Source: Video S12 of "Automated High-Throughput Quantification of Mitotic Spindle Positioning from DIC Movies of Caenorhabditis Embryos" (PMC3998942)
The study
The authors wrote an ImageJ macro, ACT, that follows the two centrosomes (spindle poles) of one-cell nematode embryos in plain DIC movies, without fluorescent markers. In DIC, centrosomes are smooth round areas in granular cytoplasm; the macro searches for the circle of lowest granularity near the previous position.

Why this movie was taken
It is the ACT output for one input movie (Video S11), used to illustrate how the tracking performs. Single panel, one Caenorhabditis embryo in DIC (grey), anterior to the left; species and genotype are not stated. Overlay: cyan, anterior centrosome as located by the program; magenta, posterior; circles and squares are drawn around these positions. Coordinates are printed, and a black line gives their distance in µm. BB and SC are tracking settings (boundary box, scanning circle). The meaning of the yellow dots is not stated. Usual acquisition was one image per 0.5 s at 0.129 µm/pixel; the printed clock runs from 121.00 to 243.50 s.

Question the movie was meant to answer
How do the positions marked by the program compare with the centrosomes visible in the DIC image over the movie?

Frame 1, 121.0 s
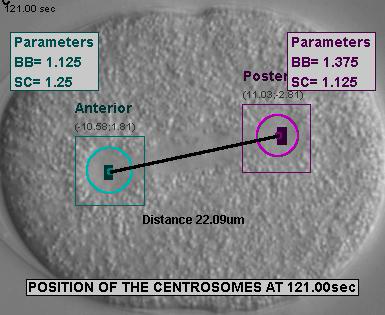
This is a one-cell nematode embryo in mitosis, in which the spindle is positioned to set where the cell will cleave. Two centrosomes form its poles, nucleating spindle microtubules inward and astral microtubules outward to the cortex. In C. elegans, cortical GPR-1/2–LIN-5 complexes anchor dynein, which pulls on astral microtubules. Stronger net posterior pulling shifts and rocks the spindle, and anaphase pulling helps separate the poles. In DIC the centrosomes are visible without labels because yolk granules and other organelles are largely excluded from their dense, microtubule-rich centres. The test is whether the program's marks stay on these smooth areas as the poles move.

The embryo has probably entered anaphase: the marked poles are 22.09 µm apart, nearly half the cell's length, with a smooth, granule-poor strip between them that fits a spindle. The spindle lies oblique to the long axis, its posterior pole nearer one flank, which could be a moment in transverse rocking, though one frame cannot show motion. Its midpoint is close to the cell centre. Shallow notches on both flanks near mid-length may be early furrowing, but could be residual cortical folds. Both marks sit in or near smoother cytoplasm, although the overlay hides the centrosome centres.

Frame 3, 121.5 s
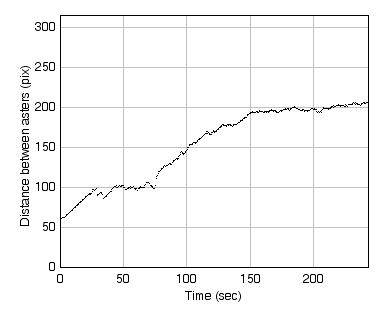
The embryo itself is not shown here; a trace of marked pole separation across the recording, about 0–243 s, reviews the division. At 121 s it reads about 170 pixels, matching the printed 22.09 µm at 0.129 µm/pixel.

The marks move from about 8 to 12 µm apart in the first 25 s, then hold near 13 µm until about 75 s. The plateau fits metaphase, when kinetochore attachments and chromatid cohesion resist outward pull. The climb before it may not be pole movement: it is almost a straight line, and in C. elegans the centrosomes already lie apart along the long axis at nuclear envelope breakdown (PMC5071606), so a mark may simply have been misplaced. The spindle then lengthens to about 25 µm by 150 s, averaging roughly 0.15 µm/s. This supports the earlier anaphase reading: cohesin loss probably lets cortical dynein draw the poles apart, with midzone microtubules resisting. Slower growth to about 26.5 µm fits late anaphase or telophase.

The drops near 30 s and the step near 75 s look too abrupt for a spindle, so they are probably at least partly tracking jumps. Separation alone reveals neither rocking nor posterior displacement, nor whether the marks sat on the centrosomes.

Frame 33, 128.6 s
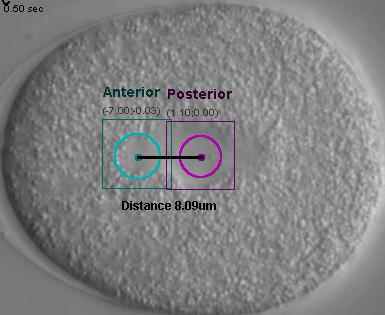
By its own clock the movie has returned to the start, so this is the same embryo before anaphase. Its poles are already well apart, but the posterior mark is not on its pole: it sits in the middle of the smooth, granule-poor area, which extends some 7 µm further posteriorly. At 0.0 s one yellow dot coincides with the anterior mark, while the other lies near the posterior end of the smooth area, 6.6 µm beyond the posterior mark and 14.8 µm from its partner. In the program's tutorial the operator places circles on the poles in the first and last frames, so these dots are probably hand-set poles. The tutorial's report also lists the anterior pole as followed forward and the posterior in reverse, so the posterior mark has probably lost its pole while working backward. The first 25 s of "separation" is therefore a tracking failure, not pole movement.

The tracks of the whole division confirm rocking: from about 85 to 180 s the poles swing transversely, largely in antiphase, every 25 s or so. The posterior pole swings farther (nearly 6 µm against 4 µm), as expected from stronger posterior dynein pulling, with microtubule springiness probably restoring it. The anterior pole nearly stops at 115 s while the posterior advances until 150 s, moving the spindle's midpoint modestly posterior. The smooth flanks here make the later notches more likely early furrowing.

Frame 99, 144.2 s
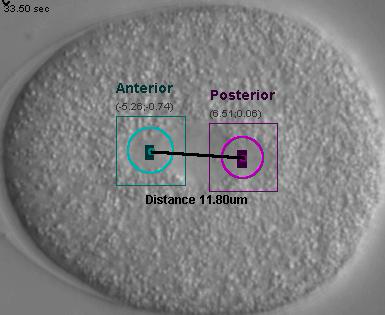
The spindle is probably in prometaphase or early metaphase, with opposing kinetochores restraining the poles, while the posterior mark is still off its pole. The granule-poor region, likely the spindle and remnants of the nuclear area, lengthens only slowly, from about 16.4 to 17.6 µm, whereas the mark crosses it, advancing 5.9 µm by 28 s and then slipping back 0.5 µm. This supports the tracking-failure explanation: few granules make spindle and nuclear cytoplasm resemble a centrosome, so a search for the smoothest circle can drift off the pole into it. The mark is close to the posterior end of the region only from about 24–28 s.

The anterior mark creeps 1.7 µm posteriorly although the region's anterior edge hardly moves, so this is mostly tracking drift. The fall from 12.65 to 11.80 µm is the drop noted on the trace; a real spindle contraction seems less likely than a change in fit, since the region does not shorten with it. No sustained rocking or furrowing is visible, consistent with a pre-anaphase cell.

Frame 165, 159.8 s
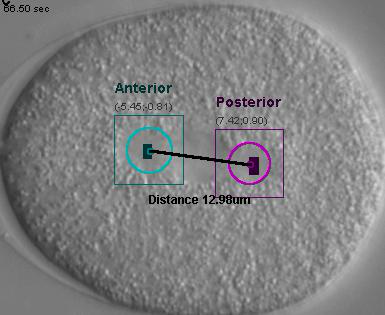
The spindle nearly holds its length, as expected when bioriented kinetochores and intact sister cohesion resist outward pulling in late prometaphase or metaphase. After a further 1.5 µm rise by 44.5 s, the marked separation stays at 12.5–13.3 µm with no sustained elongation. The granule-poor region lengthens slowly all the same, by about 1.4 µm at 0.04 µm/s, so either the spindle creeps apart a little or the centrosomes' granule-free zones grow. The embryo's flanks show no clear furrow.

The rise recovers the earlier drop to 11.80 µm and takes the separation slightly beyond its previous value, supporting a transient change in fit rather than a real contraction. Both circles now enclose smoother cytoplasm bordered by granules, consistent with centrosomes, though the marks hide their centres.

The anterior mark wanders by about 0.9 µm without net travel. The posterior mark ends about 0.9 µm farther back, mostly gained early, so sustained posterior spindle displacement is not established. The spindle's tilt varies between about 3° and 8°, but small pole movements and tracking jitter cannot be separated here. Regular rocking is not yet evident.

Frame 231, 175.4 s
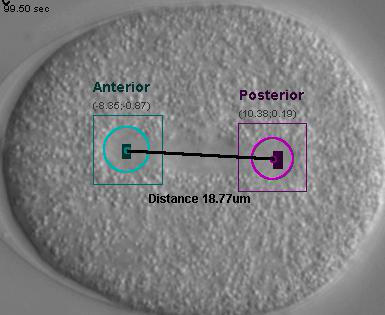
The spindle has entered anaphase: probably separase has cut cohesin, so sister kinetochores no longer hold the poles together and cortical dynein can pull them apart. After staying near 13 µm until 75 s by the clock, pole separation reaches 18.77 µm by 99.5 s, about 0.2 µm/s. The granule-poor spindle region, which had been lengthening at only about 0.05 µm/s, turns at the same time to about 0.18 µm/s.

The poles move outward almost equally, so the spindle's midpoint shows no net posterior shift; stronger posterior pulling is not yet evident along the axis. It may appear sideways instead: the posterior pole drifts toward one flank until 88.5 s, then swings back about 2 µm, while the anterior varies by only about 0.5 µm. This looks like the start of rocking.

The step near 75 s thus combines two things. The onset of elongation is real, but the anterior mark jumps 1.8 µm in 3 s while the granule boundary beside it moves only about 0.8 µm, so part of that jump is the mark regaining its pole. Furrowing is not yet visible.

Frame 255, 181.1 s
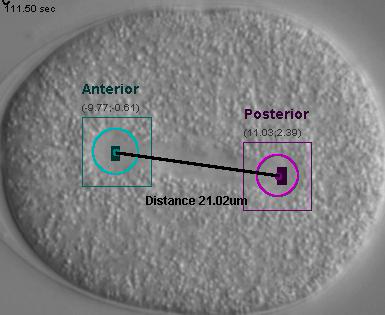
The spindle is still in anaphase, and its posterior pole is making a transverse swing. That pole moves from near the long axis to about 2.5 µm off it by 109.5 s, fastest between 101.5 and 105.5 s (nearly 0.4 µm/s), then stalls, probably at a turning point. In C. elegans, dynein on the side being approached pulls cooperatively while opposing motors detach; load-dependent detachment and microtubule springiness then reverse the motion. The speed profile fits that model but cannot show motors.

The anterior pole shifts sideways only about 0.3 µm, so the tilt grows from about 3° to 8° mainly through posterior movement, supporting stronger posterior pulling; clear antiphase is not seen yet. Meanwhile the spindle lengthens to 21.02 µm, at an uneven average of 0.19 µm/s.

Along the axis the anterior pole travels 1.4 µm, the posterior only 0.65, so the midpoint moves slightly anteriorly, not posteriorly. One flank looks flatter near mid-length, possibly early furrowing. Both circles still enclose smoother cytoplasm at the ends of the granule-poor strip.

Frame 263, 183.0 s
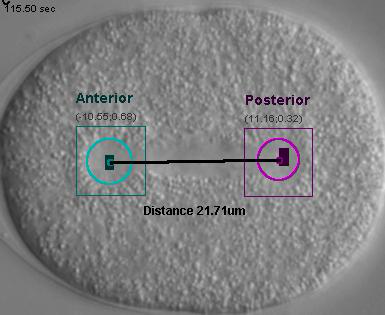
The spindle is now rocking in clear antiphase: in 4 s the posterior pole swings back about 2.1 µm toward the long axis while the anterior pole moves about 1.3 µm toward the opposite flank. The granule-poor strip turns with them, from about 8° of tilt to almost level, so this is real rotation rather than tracking error. The stall at 109.5 s was therefore a turning point.

The posterior pole returns at about 0.5 µm/s, faster than its outward swing. Probably dynein on the side it leaves has detached under load, so bent microtubules and motors across the cell drive it back. Its larger excursion puts the pivot nearer the anterior pole, again consistent with stronger posterior pulling.

The spindle also lengthens to 21.71 µm, about 0.17 µm/s, mostly through anterior pole movement, so its midpoint still gains nothing posteriorly. A shallow mid-length notch in one flank may be early furrowing. Both circles keep pace with smoother cytoplasm at the ends of the strip.

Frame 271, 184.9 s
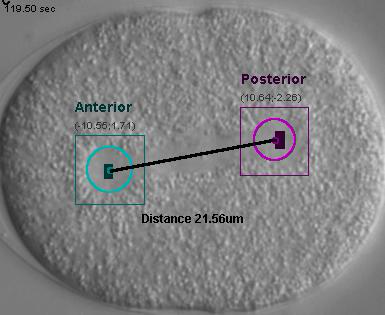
The spindle is being pulled through the long axis toward the opposite side: the posterior pole crosses from 0.3 µm on one side to 2.3 µm on the other at a fairly steady 0.65 µm/s, faster than before, while the anterior pole moves about 1.0 µm the opposite way. Cytoplasm is too viscous for a spindle to coast, and a centring spring exerts no net force at the axis. Microtubule springiness alone therefore cannot explain the crossing; dynein on the approached cortex is probably now pulling cooperatively, as in the C. elegans model.

The granule-poor strip tilts with the poles, from about 1° to 11°, so the marks follow real rotation. It also shows that the oblique spindle in the opening 121 s view was mid-rock. Elongation pauses, with separation at 21.5–21.95 µm, and the midpoint still gains nothing posteriorly. Shallow notches are visible on both flanks near mid-length, strengthening the case for early furrowing.

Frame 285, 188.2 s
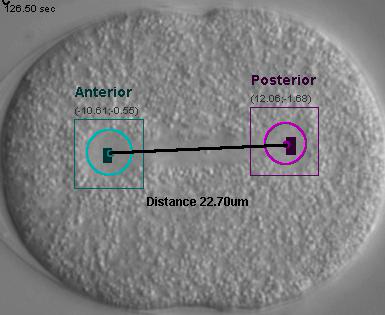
The spindle reaches the end of this swing and rocks back, while stronger posterior pulling finally appears along the axis. Tilt holds near 11° until 123 s by the clock, then falls to 3° as the granule-poor strip levels with the poles. The opening 121 s view therefore caught the rock near its extreme.

The poles do not reverse together. The anterior turns at about 120.5 s and the posterior, 3.1 µm off axis, at about 123 s; for those 2–3 s both move toward the same flank. Antiphase is thus only approximate, probably because each pole responds to its own cortical motors as well as to its partner. Both then move sideways at roughly 0.4–0.6 µm/s.

Elongation resumes, to 22.70 µm at about 0.16 µm/s. The posterior pole supplies virtually all of it, advancing 1.4 µm while the anterior stays put axially, so the midpoint shifts 0.7 µm posteriorly. The mid-length notches have deepened modestly, supporting early furrowing.

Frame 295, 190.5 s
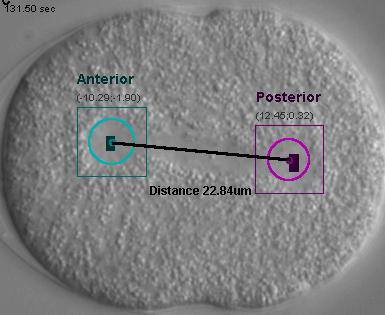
The spindle is still rocking: dynein on the newly approached sides is probably pulling each pole across while opposing motors let go. The granule-poor strip follows the poles from about 3° of tilt, through level at 128 s, to nearly 6° the other way. The posterior pole moves at about 0.6 µm/s between 127.5 and 130.5 s and crosses the long axis without slowing, again favouring active pulling over a centring spring alone. The anterior pole moves 1.4 µm oppositely, then stalls from 130.5 s, about 10 s after its last turn. It may be about to reverse; the posterior's slowing in the last second could be jitter.

Separation reaches 23.04 µm by 129 s, then stops increasing; the final 0.2 µm drop is too small to call shortening. The midpoint gains about 0.35 µm posteriorly, extending the modest displacement. Both flanks remain indented roughly level with the spindle's midpoint, consistent with early furrowing specified by the anaphase spindle.

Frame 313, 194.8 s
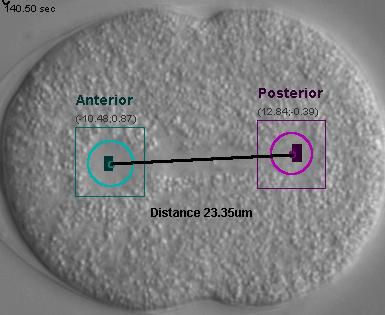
The spindle reverses its rock again, with weaker swings of the posterior pole. The slowing seen earlier in that pole was real: it turns at about 134.5 s by the clock, only 1.2 µm off axis against 3.1 µm on the other side, then returns at about 0.26 µm/s. The anterior pole turns first again, after about 133 s, and now moves farther, 2.8 µm against 1.6, crossing the axis at nearly 0.5 µm/s. In this half-swing the pivot therefore lies nearer the posterior pole, so larger posterior excursion is not a fixed rule. In the C. elegans model, cortical dynein detaching less readily damps rocking, which could explain this, but one small swing cannot establish it.

The granule-poor strip follows the poles from nearly 7° of tilt, through level at about 138 s, to 3° the other way. Elongation slows to about 0.06 µm/s, reaching 23.35 µm, with almost no midpoint shift. Both mid-length notches deepen, so cytokinesis is now under way, probably through actomyosin contraction at the equatorial cortex.

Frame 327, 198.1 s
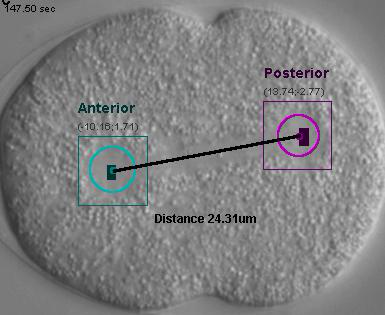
The spindle makes another strong rock while the posterior pole is also pulled along the axis. That pole moves sideways at nearly 0.6 µm/s, crosses 2 µm off axis, then slows to below 0.1 µm/s by 147.5 s, probably nearing a turning point where load-dependent dynein detachment and microtubule springiness would favour reversal. It moves 2.4 µm against the anterior's opposite 0.8, so the pivot is again nearer the anterior pole. The weak swing to 1.2 µm was therefore not the start of abrupt damping: successive full posterior excursions are about 5.6, 4.3 and 4.0 µm, a gradual decline.

The granule-poor strip turns with the poles from 3° to nearly 11°. Separation rises to 24.31 µm (about 0.14 µm/s), with the posterior pole advancing 0.9 µm and the anterior following by 0.3, shifting the midpoint 0.6 µm posteriorly.

The furrow deepens more on the flank the posterior pole approaches than on the opposite one. Asymmetric furrowing is known in C. elegans, so the spindle's tilt need not be its cause.

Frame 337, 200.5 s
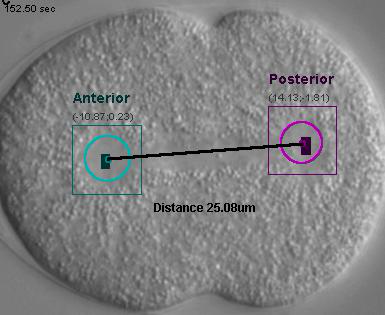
The spindle has reversed again and is swinging back toward the long axis. The posterior pole does turn at about 147.5 s, 2.8 µm off axis, supporting the predicted turning point. Both poles start back slowly, then speed up: in the last second the anterior moves sideways at nearly 0.6 µm/s and the posterior at 0.45. Motors on the sides being left are probably detaching while those across the cell engage. The anterior covers more ground (1.5 µm against 1.0), so the pivot is again nearer the posterior pole. The granule-poor strip levels with them, from nearly 11° of tilt to 5°.

Separation grows from 24.31 to 25.07 µm by 151 s, fastest in the first 1.5 s, then pauses. The anterior pole supplies about two-thirds of it, so its near-stop at 115 s was not permanent, and the midpoint slips back anteriorly by only about 0.15 µm.

The deeper furrow sharpens into a narrow cleft while the opposite one deepens little, so ingression remains asymmetric, probably through uneven equatorial actomyosin contraction.

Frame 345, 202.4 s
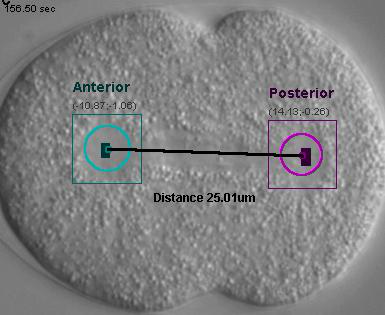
The spindle is still rocking, but more slowly and without lengthening. The posterior pole swings back 1.55 µm, averaging about 0.4 µm/s, against roughly 0.6 in earlier strong swings; the anterior moves 1.3 µm oppositely and slows from about 0.4 to 0.25 µm/s. Since 147.5 s the two have moved almost equally, so this half-swing pivots near the spindle's midpoint. That fits weakening or more balanced cortical pulling in late anaphase, though the motors cannot be seen.

The granule-poor strip levels with the poles at about 155 s, then tilts nearly 2° the other way. Both poles were then about 0.8 µm to the same side of the long axis, toward the deeper furrow, so the spindle is slightly off-centre as it rotates. Separation stays at 25.0–25.2 µm with no net axial shift, extending the pause.

The shallower furrow sharpens from a broad dent into a notch, so equatorial actomyosin is probably now folding the cortex from both flanks, still unequally.

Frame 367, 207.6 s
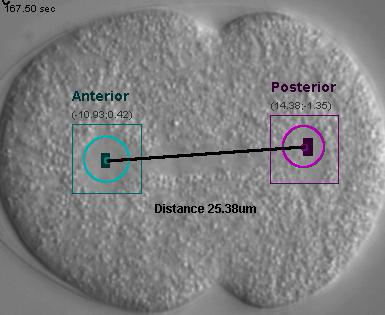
The spindle completes another reversal in a damping rock. The posterior pole turns near 162 s by the clock, only 0.7 µm off axis, making its latest full excursion about 3.5 µm and continuing the gradual decline. The anterior again turns first, near 160 s. The posterior then moves 2.1 µm back across the axis at roughly 0.4 µm/s, while the anterior crosses oppositely and slows. The granule-poor strip follows from about 4° of tilt one way to 4° the other. Cortical dynein is probably still alternating sides, but with less net pulling.

Separation rises only to 25.38 µm (about 0.03 µm/s) and the midpoint barely moves, so axial forces are near balance as elongation nears its end.

Both furrows deepen, and the lagging one becomes a sharp cleft, partly catching up as equatorial actomyosin probably keeps contracting. The furrows lie slightly posterior of mid-length, marking out a larger anterior daughter, as in the asymmetric first division of C. elegans.

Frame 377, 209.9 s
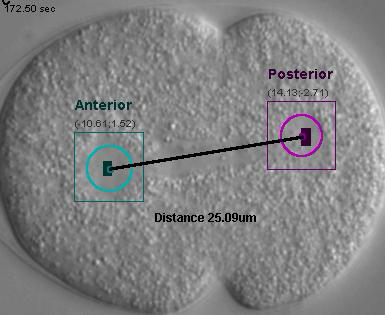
The spindle makes another strong rock, then slows as its posterior pole probably nears a turning point. That pole moves 1.4 µm farther off axis, from about 0.45 µm/s to below 0.1 µm/s in the last second, when load-dependent dynein detachment and microtubule springiness would favour reversal. Its excursion is already about 3.4 µm, so this swing is hardly weaker than the last 3.5 µm one and damping is shallow at best. The anterior pole, which had been slowing, picks up again to about 0.3 µm/s and moves 1.1 µm oppositely. The granule-poor strip follows the poles from 4° to nearly 10° of tilt.

Marked separation slips from 25.38 to 25.09 µm, close to tracking scatter, and the midpoint barely moves. Elongation has therefore paused, with axial forces near balance.

Both furrows continue folding inward modestly and now look like narrow clefts, so equatorial actomyosin is probably still contracting while the spindle rocks between them.

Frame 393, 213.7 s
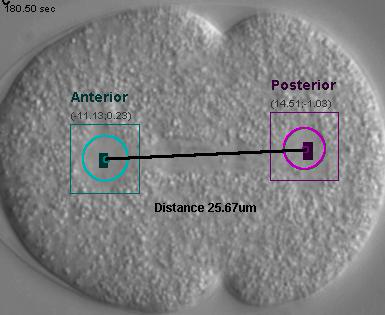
The spindle rocks back toward the long axis, reversing about where the last slowing suggested. Its posterior pole turns near 175 s by the clock, 2.9 µm off axis, making the full excursion about 3.6 µm. That matches the previous 3.5 µm, so damping has levelled off for now. The anterior pole turns at nearly the same moment instead of leading by 2–3 s, so reversal is closer to true antiphase.

The return is moderate: the posterior moves 1.9 µm at about 0.35 µm/s and the anterior 1.3 µm oppositely. The granule-poor strip levels with them from about 10° of tilt to 3°. Cortical dynein is probably still switching sides, with net pulling weaker than in mid-anaphase.

Separation reaches about 25.6 µm by 176.5 s, then holds. Both poles move outward slightly and the midpoint stays put, so the earlier slip was probably scatter within slow late elongation. The furrows show no clear further ingression in these 8 s, although the interval is short.

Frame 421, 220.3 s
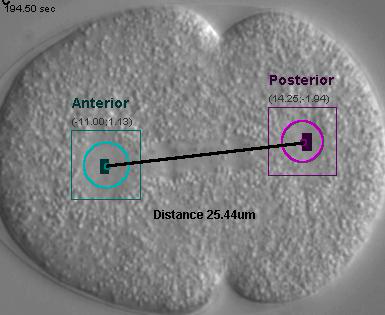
The spindle's rocking is now clearly weakening: its posterior pole turns back before reaching the long axis. That pole stalls at about 183–185 s by the clock, still 0.7 µm off axis, so its excursion is only about 2.2 µm against 3.6 before. Damping has therefore resumed after the levelling-off in my last note. A spring toward the axis would not reverse the pole short of it, so motors on the original side are probably regaining the advantage while those opposite pull too weakly.

The poles then separate sideways slowly, the posterior at up to 0.2 µm/s and the anterior oppositely at about 0.1, tilting the line between them from under 2° to 7°. The granule-poor strip no longer runs unbroken from pole to pole: granules are filling the stretch between the posterior pole and the central strip, and begin to do so more weakly on the anterior side. The microtubule bundles linking poles to chromosomes are probably thinning there as the cell leaves anaphase.

Separation peaks at 26.02 µm and ends at 25.44 µm with little midpoint shift, so net elongation is negligible. The furrow on the flank the posterior pole approaches deepens slightly, but no membrane yet crosses the strip, so cytokinesis remains incomplete.

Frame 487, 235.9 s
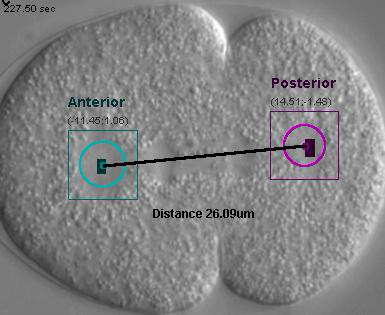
The spindle has stopped rocking, probably because cortical dynein no longer generates enough alternating pull to swing it as the cell moves into telophase. Over 33 s by the clock, longer than one earlier rocking cycle, the posterior pole stays 1.5–2.2 µm off axis on the same side and the tilt eases only from about 7° to 6°. Falling net force or microtubule dynamics could also contribute. Separation dips to 25.1 µm, then stays near 26.1–26.2 µm from 216.5 s, so elongation is nearly finished.

The spindle region breaks up instead. Granules now separate each pole from the centre, and two smooth, rounded patches stand out at the ends of the remaining midzone strip. These are probably daughter nuclei re-forming around the separated chromosomes. The posterior pole's smooth area also narrows along the axis while the anterior one stays rounder; in C. elegans telophase, microtubule pulling flattens the posterior centrosome while the anterior stays spherical (PMC13643532).

Cytokinesis advances. Both furrows lengthen inward, probably by equatorial actomyosin contraction, and the one away from the posterior pole overtakes the earlier leader, so furrow asymmetry was not fixed. The two future daughters now press together along its narrow cleft. No membrane crosses the midzone yet, so the cells are still connected.

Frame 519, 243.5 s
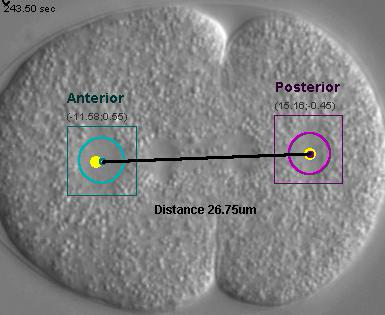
Cytokinesis keeps closing on the telophase midzone, probably driven by equatorial actomyosin. The furrow away from the posterior pole lengthens inward as a thin seam, and its outer notch closes slightly as the future daughters press together. The opposite furrow advances less. No membrane visibly crosses the midzone, so the movie ends before division is complete.

The two smooth patches just inside the poles have become rounder and better defined, nearly 10 µm apart, with granules between each patch and its pole. They are probably re-forming daughter nuclei.

The spindle does not resume rocking. The line between the marks eases from about 5.6° to a little over 3° by 243.0 s. The last step to 2° comes from the posterior mark jumping 0.55 µm sideways in the final 0.5 s, where it meets a yellow dot that is probably a hand-set pole, so it is not pole movement. Separation rises unevenly to about 26.7 µm, about 0.04 µm/s, although the granule-free region does not lengthen, so real elongation is doubtful.

Both circles still enclose smoother cytoplasm beyond the nuclei. The anterior mark, probably followed forward to this point, lies just under 1 µm from its dot. The marks therefore followed the centrosomes plausibly through anaphase, with the weakest agreement at the start.

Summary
The one-cell embryo positions a spindle to set where it will cleave. In C. elegans, cortical dynein pulls on astral microtubules; that mechanism is inferred here, because no motors are visible. By the printed clock, the marked poles held about 13 µm apart from 44 to 75 s, consistent with cohesion-restrained metaphase, while the granule-poor spindle region lengthened only slowly. Anaphase began at about 75 s, when that region switched to lengthening at nearly 0.2 µm/s; pole separation reached 18.8 µm by 99.5 s, 25.1 µm by 151 s and about 26.7 µm at the end. From about 85 s to the mid-180s the poles rocked roughly in antiphase, with a period near 25 s (about 0.04 Hz in C. elegans, PMC5071606), and swings damped gradually. Net posterior displacement was modest: the spindle midpoint gained about 0.8 µm between 99.5 and 151 s and little afterwards. Shallow notches were present by 121 s, and both furrows clearly deepened from about 131 s, their bases moving 2–3 µm posteriorly by 181 s and marking out a larger anterior daughter. After about 180 s granules separated the poles from the centre, probable daughter nuclei appeared and the posterior centrosome area narrowed along the axis. Cytokinesis, probably driven by actomyosin, was incomplete at the end.

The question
The movie answers this well in outline: tracking failed early and was plausible later. At 0 s the posterior mark sat inside the spindle or nuclear area, 6.6 µm from a yellow dot that is probably the hand-set pole. The untracked input movie of the same embryo shows the smooth region already about 16 µm long then. In the program's tutorial the posterior pole is followed in reverse, so this mark probably lost its pole going backward, before about 25 s. The apparent 8-to-12 µm separation is therefore an error. From about 45 s both marks sit roughly 2–3 µm inside the ends of the smooth region, and transverse positions measured separately in the input movie follow the marks closely through the rocking. Part of the anterior step near 75 s is tracking error, and the posterior jump in the last 0.5 s is the mark meeting its dot. The final anterior mark lies just under 1 µm from its dot. The overlay hides the centrosome centres, so accuracy between these hand-set points is not fully measured.

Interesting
1. The anterior pole often reversed before the posterior, by 1–3 s in early swings, but nearly together at 174 s. Each pole may have its own cortical force oscillator, coupled through the spindle. An overall lead of about 2 s also appears in the input movie without the program's marks, and lag from the probable tracking directions would tend to hide it. Confidence is moderate, since later swings are less clear. Imaging labelled centrosomes faster, then cutting the midzone by laser, would test this.

2. The furrows advanced unequally, and the lead passed from one flank to the other between about 194 and 205 s, when the spindle stayed tilted. Spindle tilt might bias equatorial signalling, but unilateral ring closure in C. elegans is attributed to spindle-independent signals (PMC12013513), and focal plane could contribute. The exchange is fairly clear; its cause is uncertain. Myosin and RhoA reporters imaged in three dimensions, with altered rocking, would separate these.

3. Two smooth patches just inside the poles, nearly 10 µm apart at 243.5 s, are probably re-forming nuclei. The input movie runs 43 s longer and shows them enlarging in separate daughters as a membrane closes between them, so confidence is fairly high. The posterior centrosome area narrows while the anterior stays rounder, matching known posterior flattening (PMC13643532). Labelled histone, nuclear envelope and centrosome material would confirm both.

